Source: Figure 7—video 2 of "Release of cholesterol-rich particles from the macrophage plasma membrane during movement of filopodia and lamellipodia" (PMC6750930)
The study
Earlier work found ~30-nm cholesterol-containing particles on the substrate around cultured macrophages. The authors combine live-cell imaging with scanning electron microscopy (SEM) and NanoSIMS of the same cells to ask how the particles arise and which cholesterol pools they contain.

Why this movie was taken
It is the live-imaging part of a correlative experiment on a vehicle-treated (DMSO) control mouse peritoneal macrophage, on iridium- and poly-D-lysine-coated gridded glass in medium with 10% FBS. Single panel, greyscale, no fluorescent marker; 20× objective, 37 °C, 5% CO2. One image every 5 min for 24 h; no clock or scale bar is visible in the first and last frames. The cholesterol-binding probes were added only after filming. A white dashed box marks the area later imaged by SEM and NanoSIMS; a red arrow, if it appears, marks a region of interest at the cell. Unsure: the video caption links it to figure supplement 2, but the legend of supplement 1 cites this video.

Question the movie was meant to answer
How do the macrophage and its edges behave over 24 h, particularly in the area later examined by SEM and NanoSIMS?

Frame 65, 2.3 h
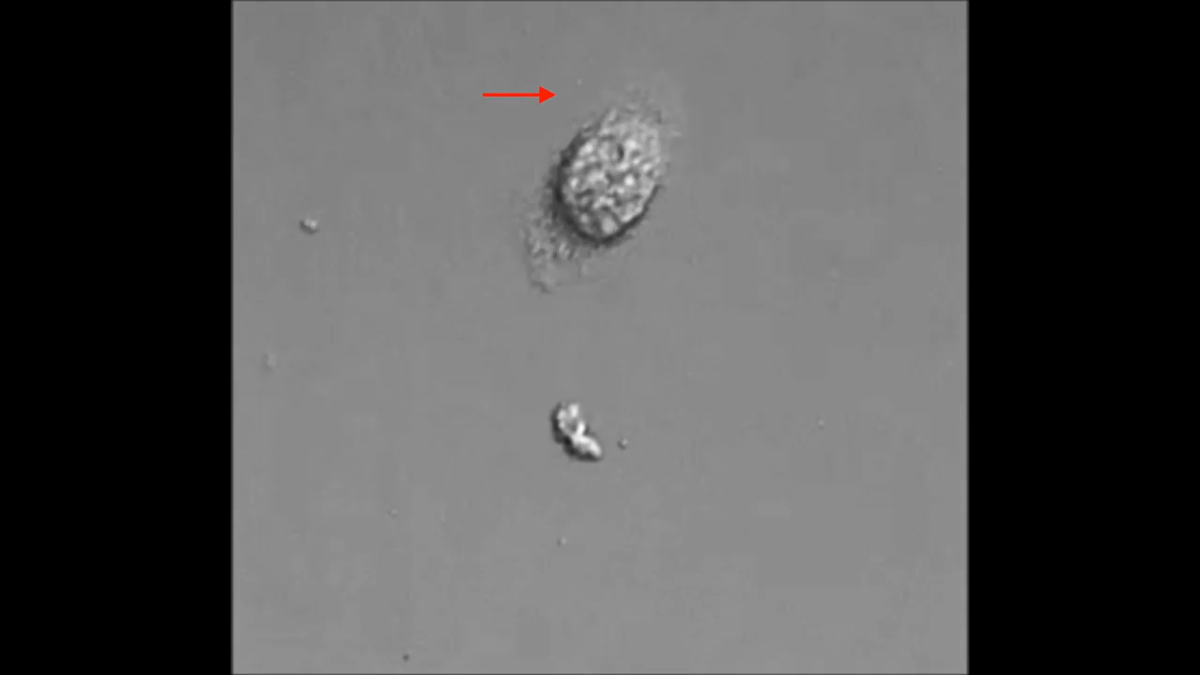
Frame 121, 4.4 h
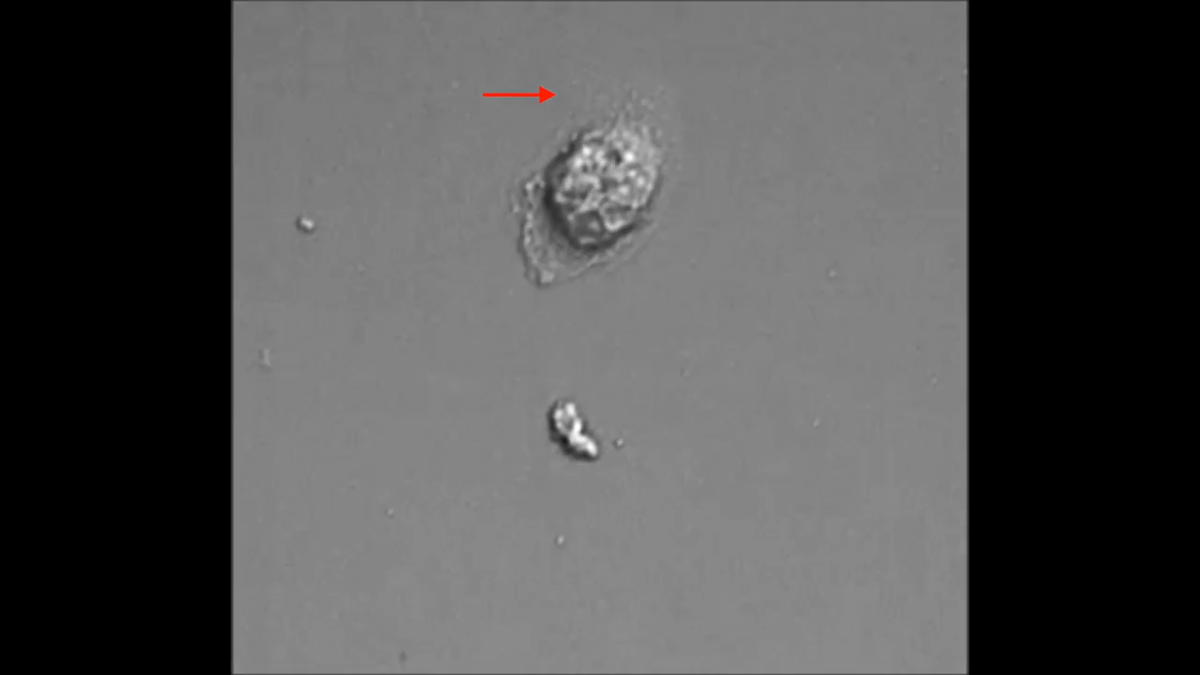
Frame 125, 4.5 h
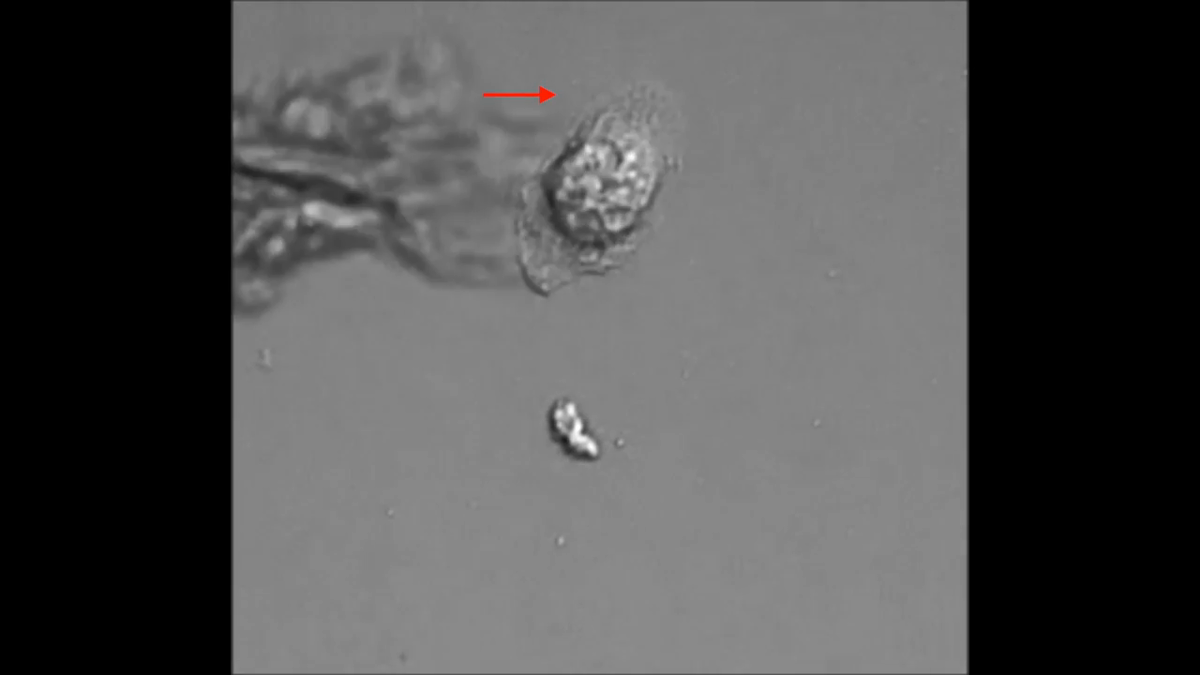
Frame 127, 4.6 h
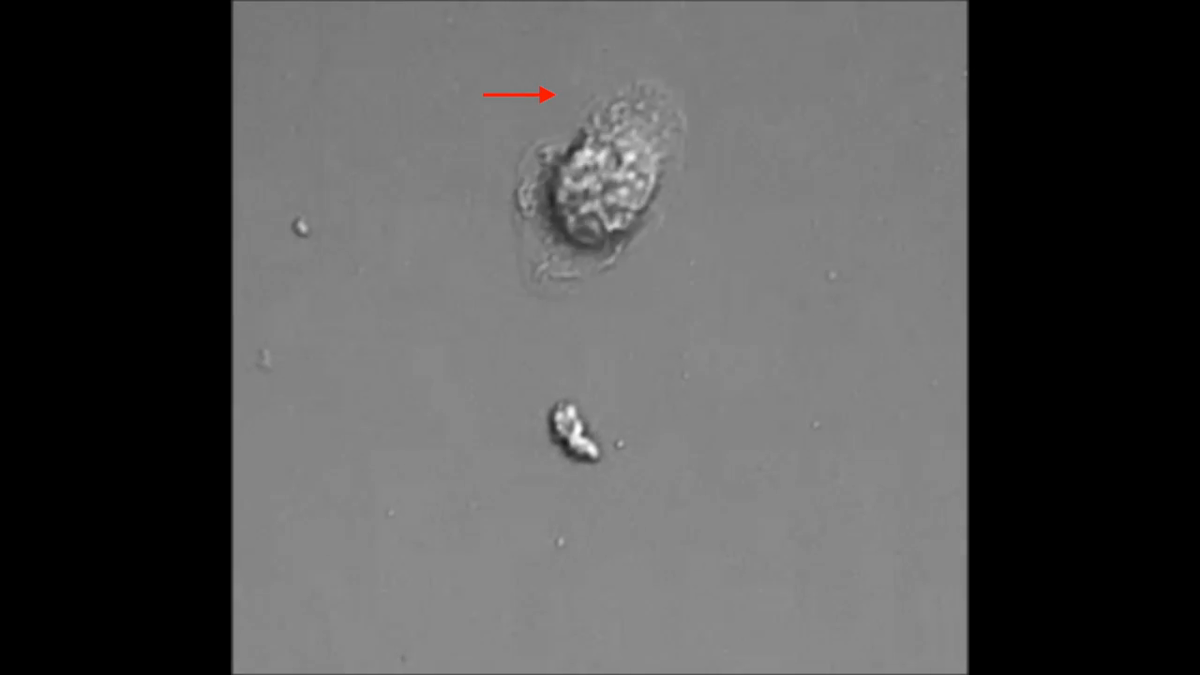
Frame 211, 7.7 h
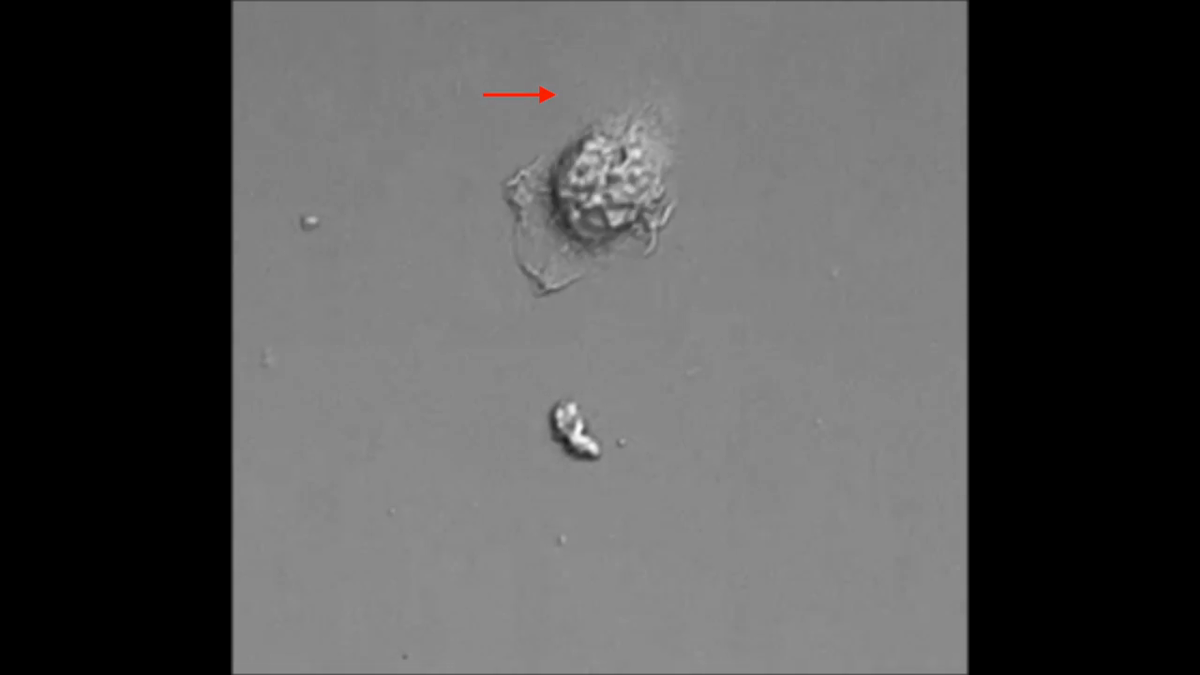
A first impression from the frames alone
Two fixed points where ruffles keep re-forming while the edge between them turns over in minutes. Seen: raised folds return at nearly the same outer corner throughout the movie, and at the flank corner for most of it (for example about 5.5, 7.7, 8.9, 13.7 and 16.8 h), although the sheet between them fades and is rebuilt repeatedly. Established: adhesions in active macrophage lamellae often turn over within minutes, so reuse of the same sites for many hours is not the simplest expectation. Inference: a long-lived adhesion, a retraction fibre, a substrate defect, or membrane or matrix the cell itself left there could act as a spatial memory that guides re-spreading. If membrane is shed wherever an edge lifts from a stuck point, these corners could be deposition hot spots, yet they lie outside the box chosen for SEM.

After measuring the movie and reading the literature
Ruffles favour one corner of a stationary macrophage
In this one macrophage, short-lived folds form most strongly at one sharp corner of the spread edge, and that edge is still detectable in 208 of 220 images, so the cell does not appear to pull away and find the same spot again.

The cause is untested: no adhesion, tension or Rac marker was imaged, and only one cell was measured. What can be tested is where folds form and whether the sheet goes away.

The macrophage hardly moves, and its lower-left lamella has a sharp outer corner and a blunter flank corner. The first reader saw folds return to both while the sheet between them seemed to vanish and be rebuilt, and suggested a spatial memory on the substrate.

After removing repeated frames (220 distinct images) and drift, the outer corner stands out. It is more textured than mid-edge in 171 of 220 images, and in 5 of 5 fifths of the film. The brightest point falls within 10 px of one position in half the images, against 14% expected. Individual folds are brief, with almost no correlation from one image to the next. The flank corner does not pass: 119 of 220 images, with an interval that includes zero. So there is one preferred site, not two.

The reader's premise of repeated rebuilding also fails. Using templates from quiet images of other parts of the film, the left edge is detected in 208 of 220 images and in 71 of the 75 least-textured ones; the left, bottom, outer and flank stretches are never lost together. The same test does register real retraction, at the upper-right rim: 171 of 220 and 48 of 75, with a gap of 15 images. Against this reading, 12 images lack a detected left edge, ten of them in the last fifth, and brief lifting cannot be excluded.

The source paper already shows this whole cell by SEM (Figure 7-figure supplement 1). The angular lower-left lamella is flat. The particle lawn lies at the opposite pole, where the edge retracted; none is visible beyond the corners. Fine strands near the flank might be retraction fibres, but similar ones occur along the left edge.

The simplest account is a lamella that stays spread with an angular outline, with ordinary ruffling biased to its sharpest tip. Corners are known sites of adhesion and lamellipodia in patterned fibroblasts. Curvature alone is doubtful, because the similarly curved upper-right rim lacks the excess. Footprint memory exists in other cells but is not needed here. Stable ruffling tips were seen by eye in one of four other movies, unquantified. Timing is uncertain: 220 images at 5 min make 18.3 h, not 24 h.

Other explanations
1. Spatial memory in shed membrane or matrix guiding re-spreading (about 5%). For: footprint guidance exists in other migrating cells. Against: no prolonged loss of edge; the particle lawn lies at the opposite, retracted pole and none is visible beyond the corners. Material beneath the lamella could not be seen.
2. Long-lived adhesion or retraction fibre at the outer corner (about 30%, compatible with the best explanation). For: fixed site for the whole film. Against or untested: no adhesion marker; the fine strands in SEM lie near the flank, not the outer corner, and similar ones occur along the left edge.
3. Substrate defect (about 5%). None visible outside the cell; one beneath it is not excluded.
4. Drift, repeated frames or compression: under 5% for the outer corner (5 of 5 fifths after correction). For the flank corner, chance selection is the leading account.
5. Corners as particle-deposition hot spots: contradicted for exposed substrate at published SEM resolution.

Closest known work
Nearest: PMC3237434 (opened, passages). Fibroblasts on square adhesive islands form focal adhesions in corners and extend PDGF-induced lamellipodia mainly from corners, dependent on paxillin. Same: protrusive activity biased to corners of a fixed outline. Different: imposed geometry, fibroblasts, stimulation, about 30 min, and early ruffles were not confined to corners.
PMC8257581 (opened, passages): footprints left by cells draw them back over visited ground. It matches the memory idea, not what is seen here.
PMC3914813 (not opened, search abstract): lamellipodia repeatedly appear and retract.
PMC6750930 (opened): source paper, same cell.
Left as new: one unpatterned, unstimulated macrophage with one preferred ruffling corner for 220 images.

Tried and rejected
The first edge test used templates from all images, so ruffles could have scored as edge; it was rerun with held-out quiet templates and reported for quiet images separately, with the same result. The image-independent bootstrap for the flank was replaced by blocks, and its small excess over mid-edge no longer excludes zero. Band-maximum index is saturated by the cell body at arcs 88-115 and 200-245. Local-maximum counts are highest near the outer corner but otherwise nearly flat. Episode counts depend on threshold. The first drift script failed. A box-based mapping of the live frame onto SEM fitted the flank but placed the lower tip short, so identity of the outer corner in SEM rests on shape.

